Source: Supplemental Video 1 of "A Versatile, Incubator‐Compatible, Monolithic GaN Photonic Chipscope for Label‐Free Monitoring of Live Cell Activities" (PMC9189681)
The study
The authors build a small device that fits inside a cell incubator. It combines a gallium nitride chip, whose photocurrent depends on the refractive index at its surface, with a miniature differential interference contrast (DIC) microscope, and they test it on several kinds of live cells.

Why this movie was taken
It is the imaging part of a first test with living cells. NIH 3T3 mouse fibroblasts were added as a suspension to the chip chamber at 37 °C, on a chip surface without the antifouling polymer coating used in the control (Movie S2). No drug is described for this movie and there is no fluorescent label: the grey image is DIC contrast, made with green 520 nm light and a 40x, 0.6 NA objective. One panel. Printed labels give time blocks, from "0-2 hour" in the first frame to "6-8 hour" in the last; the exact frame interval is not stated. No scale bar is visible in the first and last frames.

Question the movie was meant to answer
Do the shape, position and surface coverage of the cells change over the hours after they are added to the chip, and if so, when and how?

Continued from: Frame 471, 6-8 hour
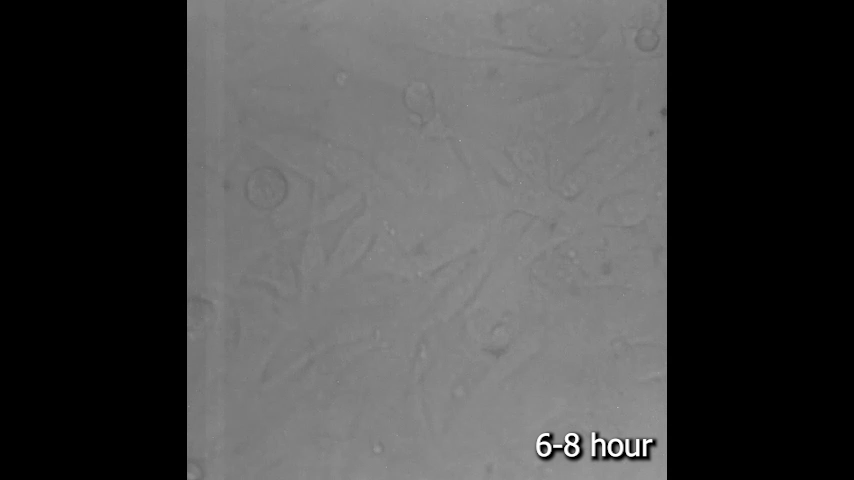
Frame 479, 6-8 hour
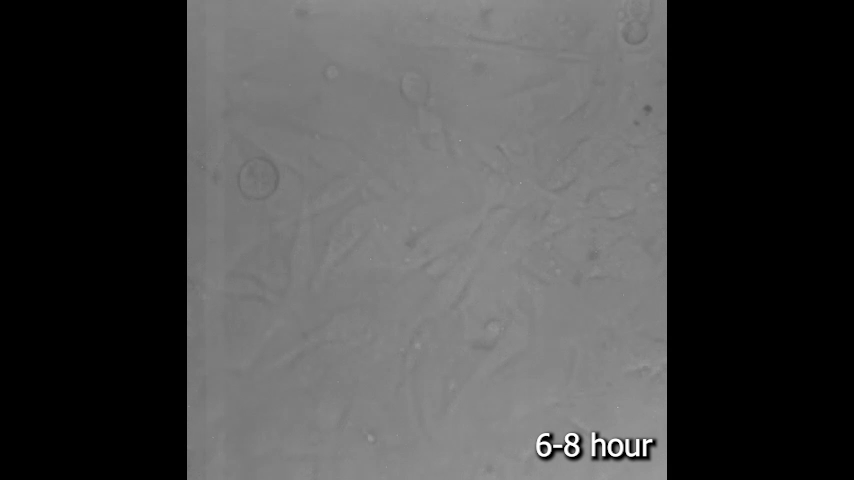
The presumptive daughters are taking different courses. The upper one stays a smooth oval, briefly tapering toward its sister, with no stable lamella. The lower one emerges as a separate, elongated body, becomes knobby and lobed, then gives way to a faint angular patch in the adjoining layer. Its earlier merging with that layer was therefore not lasting spreading. The lobes probably are blebs, formed where cytoplasmic pressure pushes membrane off a contractile cortex. Known post-mitotic blebbing fits, with the final patch marking adhesion and flattening, but focus also changes and the persistent lobes keep apoptotic fragmentation possible.

Elsewhere, the anchored fibroblasts hold their long, overlapping shapes. The broad cell in the lower right keeps its compact central body, with small knobs changing beside it. The largest cell remains an unspread disc, and most of its displacement is shared by the field. The left-edge round cell is no longer visible, but that same shift could have carried it out of view. Surface coverage appears steady, with no new wave of spreading.

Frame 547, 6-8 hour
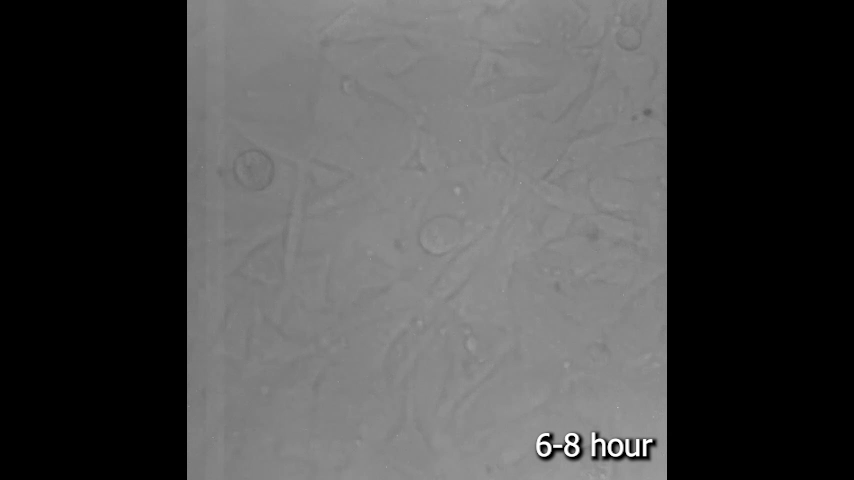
A second anchored fibroblast is leaving the flat layer and rounding up, probably to enter mitosis, while the upper presumptive daughter spreads back into it. Near the centre, a thin cell thickens into a broad lens, then an oval with a tapered end, and finishes as a smooth-edged, granular oval that still tapers on one side, at the same site. This repeats the rounding that preceded the earlier apparent division. RhoA-driven cortical tension and adhesion disassembly would explain it, but no chromosomes or furrow are resolved, so non-mitotic retraction remains possible.

The upper daughter goes from oval to lemon-shaped, then tilts, elongates and blends into the long margins of the layer. Such polarized respreading favours division over the apoptotic fragmentation I had kept open, although focus changes obscure its last stage. The lower daughter's fate is unclear: small bright knobs reappear beside its patch, then fade.

The largest cell remains an unspread disc. Long, overlapping cells still occupy most of the surface, so rounding and respreading now alter local contact with the chip without obviously changing overall coverage.

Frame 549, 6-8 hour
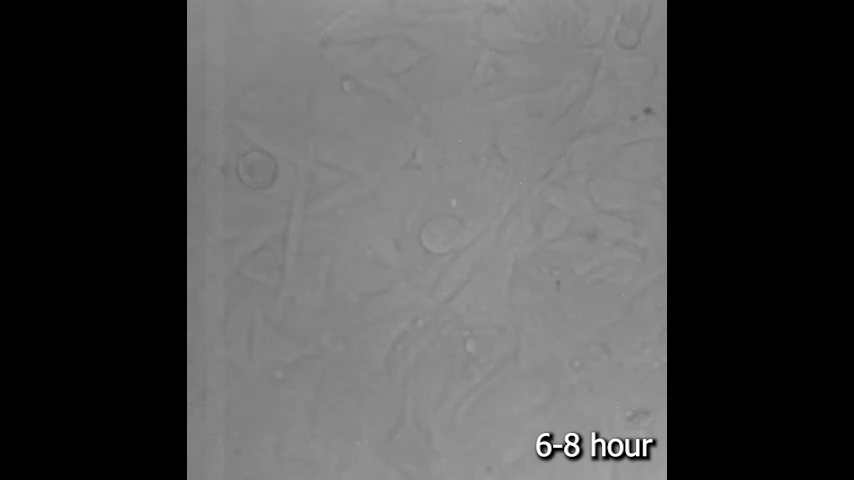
The fibroblasts are nearly at steady state: the anchored layer holds its long, overlapping shapes, and no new wave of spreading or division appears. The central cell that rounded up stays at its site as a pale, broad oval, still slightly tapered toward the neighbouring diagonal cells. The taper could be a remaining attachment or an adjacent cell's edge. Its interior looks smoother, but contrast falls across the field, so that need not be biological. With no furrow or second body, entry into mitosis remains unproven.

The largest cell is still a disc and shifts slightly with the small body beside it, while nearby flat margins barely move, consistent with weak anchorage. A ragged patch near the lower edge appears late and could be loose material or a damaged cell.

Across the movie, most of the surface has gone from scattered spheres to elongated, adherent cells, mainly from the first hours onward, though focus changes blur the exact timing.

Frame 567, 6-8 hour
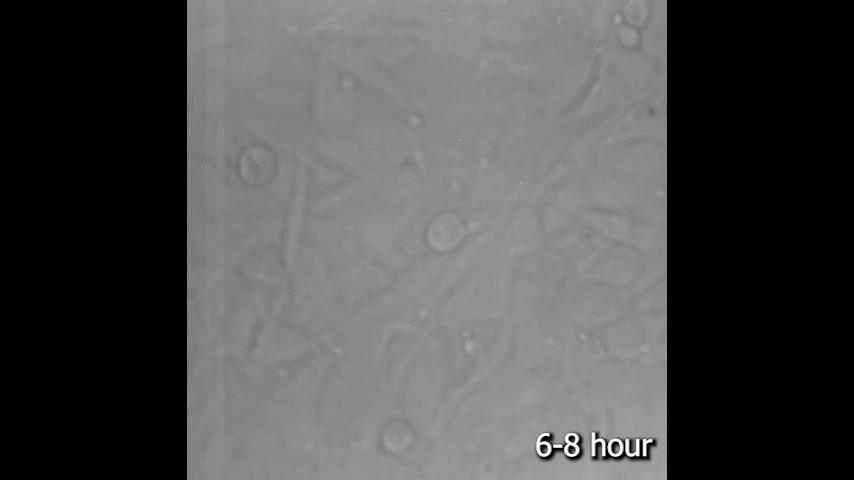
A third anchored fibroblast rounds up, so the layer is less settled than my "nearly steady state" suggested. Near the lower edge, a forked, thin cell margin first broadens into an arch, then a polygon, and finally closes into a compact, rimmed disc at the same site, while the stem leading from it fades. The central cell finishes its own rounding, changing from a tapered oval to a nearly circular body; a faint point beside it could be a retraction fibre or a neighbour's edge.

Rounding in place fits mitotic entry, in which RhoA-driven cortical tension rises as focal adhesions are dismantled. Neither cell shows a resolved metaphase plate or furrow, so non-mitotic contraction remains possible. Focus seems to rise, blurring the flat layer, but cannot alone turn a fork into a disc.

The largest cell stays unspread. The ragged patch disappears early, which favours loose material. Long cells still cover most of the surface.

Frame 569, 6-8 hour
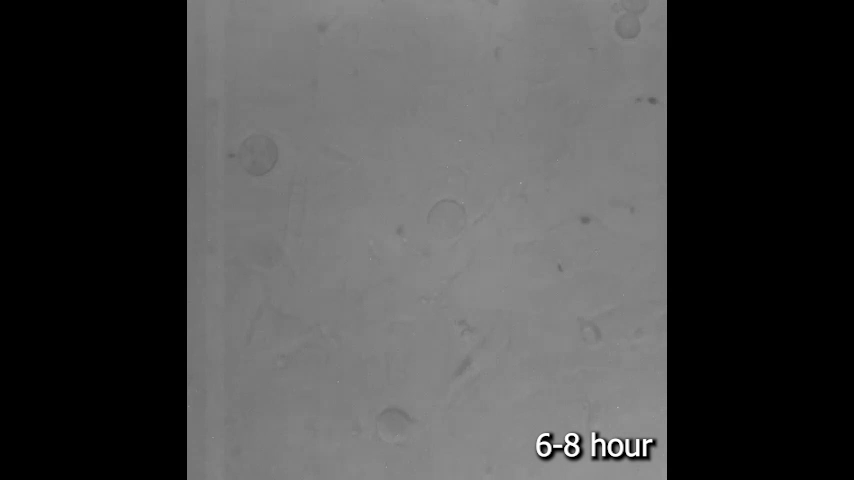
The fibroblasts show no clear new behaviour here: the flat layer seems to vanish because the focus changes abruptly and the whole field shifts together, not because the cells detach. Faint traces of the long spindle below the largest cell, the angular cells at lower left and the diagonal margins beside the central cell remain in their earlier arrangement. Thin cytoplasm bends light weakly, so its contrast depends heavily on focus.

The tall, round cells survive the refocus as discs with fine rims, supporting real rounding of the central and lower cells. Both remain single, with no furrow or metaphase plate, so mitosis is still unproven. A short point now visible on the lower cell could be a retraction fibre or a neighbour's edge. The largest cell stays unspread to the end, probably because its adhesion never overcame cortical tension, although reduced viability is possible.

Surface coverage cannot be judged from this last view; the preceding ones still show widespread elongated, anchored cells.

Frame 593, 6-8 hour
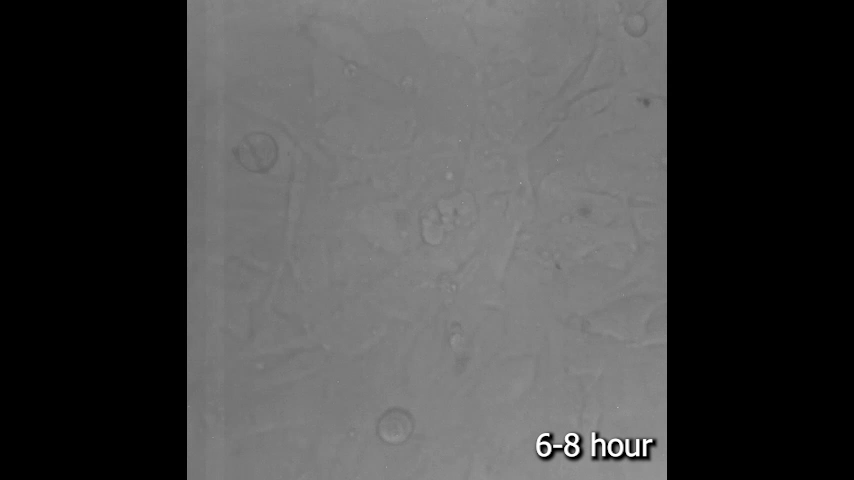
The central fibroblast that rounded up now visibly cleaves, the clearest division in this movie. It stays a single pale disc for about the first half of the interval, then stretches along a diagonal, bulges at its lower-left end and gains a waist. Within about six frames the waist deepens until two touching rounded bodies lie along that axis. A constricting RhoA-driven actomyosin ring would produce this order of elongation, furrow and separation. Only afterwards do several small knobs erupt between and around the two bodies; blebs relieving pressure in a contractile cortex would explain them. Chromosomes are not resolved, so the knobs leave apoptosis possible until daughters respread, but a furrow preceding the blebs argues for cytokinesis.

The lower cell stays a smooth disc and its point is gone, so it has not divided. The largest cell also stays round. A diagonal band becomes clear across it and lasts; it stops at the cell's rim and does not continue outside. This favours an internal structure, possibly a metaphase plate seen edge-on, over a flat cell's edge beneath, though a sphere can act as a lens.

As focus returns to the chip, long overlapping margins reappear across the surface, confirming that the anchored layer never detached.

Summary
Fibroblasts change shape through a contest between cortical actomyosin tension, which rounds them, and integrin adhesion, which lets actin push the margin outward and myosin pull the cell into an axis. None of these molecules is labelled here; the mechanism comes from other work. At 0-2 hours, nearly all cells start as separate spheres, more than seventy in view. Many then fade and broaden in place, refocusing shows granular footprints at several of those sites, and by the end of that block only about twenty sharp spheres remain among angular, flattened cells that already meet in places. At 2-4 hours, spindles and tapered cells lie flat while some remain round above them. At 4-6 hours, elongated cells occupy much of the surface, one round cell breaks into two bodies and a spindle rounds up again. At 6-8 hours, long, overlapping cells persist. The rounded spindle cell gives two bodies, one of which respreads; two other cells round up, and the central one furrows into two. Adhesion therefore dominates, but remains reversible. The largest round cell never visibly spreads.

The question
Yes, but the movie answers it only partly. Shape change is clear: many spheres flatten within the 0-2 hour block, a spindle is plain at 2-4 hours, and elongated cells dominate at 4-6 and 6-8 hours. Position changes too: loosely held round cells drift, while anchored cells mostly stay in place. Shared field shifts at refocusing and block changes are not migration, and directed crawling is not shown. Surface coverage appears to rise from late in the first block, mainly before 6 hours, and then hold, but focus changes hide thin cells, and some round cells may have left. Percentage coverage and exact rates cannot be given; the blocks hold 129, 120, 135 and 209 frames, so time per frame may differ between them. In Movie S2, on the non-adhesive surface, cells instead gather into clumps, many stay round or compact with thin processes, and bare areas persist through 6-8 hours. The two movies together therefore suggest that the bare surface permits broad spreading.

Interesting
1. Three rounded cells probably divide from 4-6 hours onward, two of them after first flattening. Cells already late in the cycle at plating may need only brief attachment before mitosis. I am fairly confident for the spindle cell, because a daughter respread, and for the central cell, because a furrow precedes its knobs; the lower-left cell, which fragmented and faded, could be apoptotic. Histone-H2B and annexin V imaging would separate these outcomes.

2. The largest tracked cell stays round and drifts for hours while neighbours spread, and a late diagonal band inside it stops at its rim. It could be arrested in mitosis with an edge-on metaphase plate, polyploid, poorly viable, or resting on other cells. Persistence is fairly certain; the band's nature is not, because a sphere can image an edge beneath it. Viability dye, DNA staining and z-stacks would test this.

3. Spread cells often lie nearly parallel with neighbours, suggesting contact guidance between fibroblasts. Confidence is low to moderate, because surface texture or flow could also align them. Measuring alignment across seeding densities, with flow stopped or redirected and on smooth glass, would help.

